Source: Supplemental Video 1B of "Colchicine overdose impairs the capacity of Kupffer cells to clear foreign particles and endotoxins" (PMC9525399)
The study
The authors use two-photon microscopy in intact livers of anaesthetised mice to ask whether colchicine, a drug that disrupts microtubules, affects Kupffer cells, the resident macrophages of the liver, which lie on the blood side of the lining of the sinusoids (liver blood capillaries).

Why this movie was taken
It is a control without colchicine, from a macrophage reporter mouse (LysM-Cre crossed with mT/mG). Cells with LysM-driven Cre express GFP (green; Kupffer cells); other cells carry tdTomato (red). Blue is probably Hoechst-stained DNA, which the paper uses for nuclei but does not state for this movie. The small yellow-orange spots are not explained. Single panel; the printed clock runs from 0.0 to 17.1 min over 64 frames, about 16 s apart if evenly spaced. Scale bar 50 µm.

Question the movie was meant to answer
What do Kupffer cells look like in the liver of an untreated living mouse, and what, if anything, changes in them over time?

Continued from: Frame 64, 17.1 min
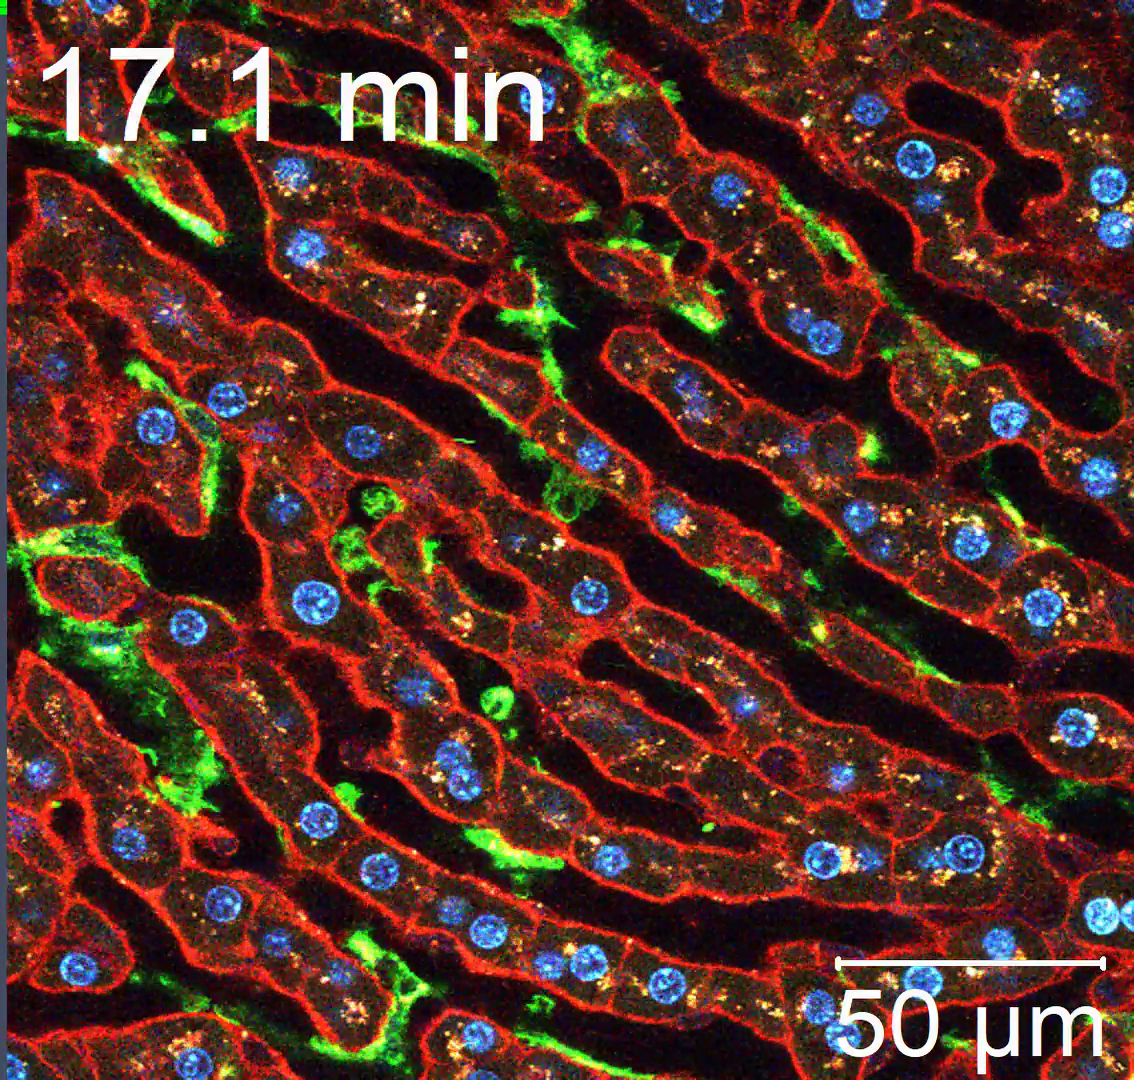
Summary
Hepatocyte plates line blood-filled sinusoids, where GFP-positive Kupffer cells stay anchored while their membranes face the blood. From 0.0 to 17.1 min these cells kept their posts and spread, irregular shapes. Their margins changed between frames, with fringes, loops and lumen-crossing arms. The large GFP-positive expanse became denser by 3.5 min, loosened into a mesh by 4.3 min, filled most of its lumen at 6.0–6.5 min, and thinned to a wall-hugging band by 7.0–7.3 min. Elsewhere a strip curled into a ring by 5.8 min, which shrank to about 3 µm and lasted until about 8.3 min. Actin-driven ruffling probably powers this, but actin is unlabelled and no uptake was seen.

Rounded GFP-outlined cells, probably LysM-lineage neutrophils or monocytes, paused and left at about 4.0–5.5 and 10.8–11.3 min, and one crawled 8–9 µm within half a minute after 14.1 min. Several occupied narrow sinusoids at 17.1 min. Others crossed in single frames as streaks. A few round bodies carried tdTomato instead, probably blood cells without LysM-Cre activity.

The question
In this untreated liver, Kupffer cells are branched or flattened along sinusoid walls, with ragged processes reaching into the lumen. They do not visibly migrate or round up overall; what changes is their membrane, within seconds to minutes. The 0.0, 2.0, 4.3 and 9.8 min frames lie close to one plane, and 17.1 min fairly close; they show the same cells in place with different fringes. The expanse from 3.0 to 8.3 min shows remodelling best.

The movie answers the question partly. Position and general form are clear, but one section, the focus changes from about 11 min onward and the clock skip from 12.3 to 14.1 min limit process-level tracking. The arm that bridges a sinusoid at 11.5–12.3 min, for example, comes and goes with the focal plane. LysM-Cre also labels other myeloid cells, some masses beside Kupffer cells last one frame and are probably passing leukocytes, and this control alone cannot show a colchicine effect.

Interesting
1. Rounded cells occupied the same narrow sinusoid pocket at 4.0–5.5 min, about 14.3 min and 17.1 min, beside Kupffer processes. This could be a preferred stopping site, set by narrowness, adhesion molecules or Kupffer contact. Confidence is moderate for the recurrence, low for the cause. Labelling Ly6G and monocyte markers with fast volume imaging, then blocking adhesion or depleting Kupffer cells, would test it.

2. Kupffer arms and loops repeatedly narrowed lumens, and one strip closed into a lasting ring. They may increase contact with passing cargo, swallow plasma by macropinocytosis, or locally slow flow. Shape change is well supported, function is a guess. Fluorescent plasma and particles could measure flow, capture and whether such rings seal around fluid; an actin reporter would test the mechanism.

3. At 14.8 min the shifted plane shows broader GFP-positive bodies with dark, possibly nuclear, centres at several junctions where other frames show mostly thin strips. Many separate patches may therefore belong to one cell. Confidence is moderate. Repeated z-stacks with sparse multicolour labelling would show cell boundaries.

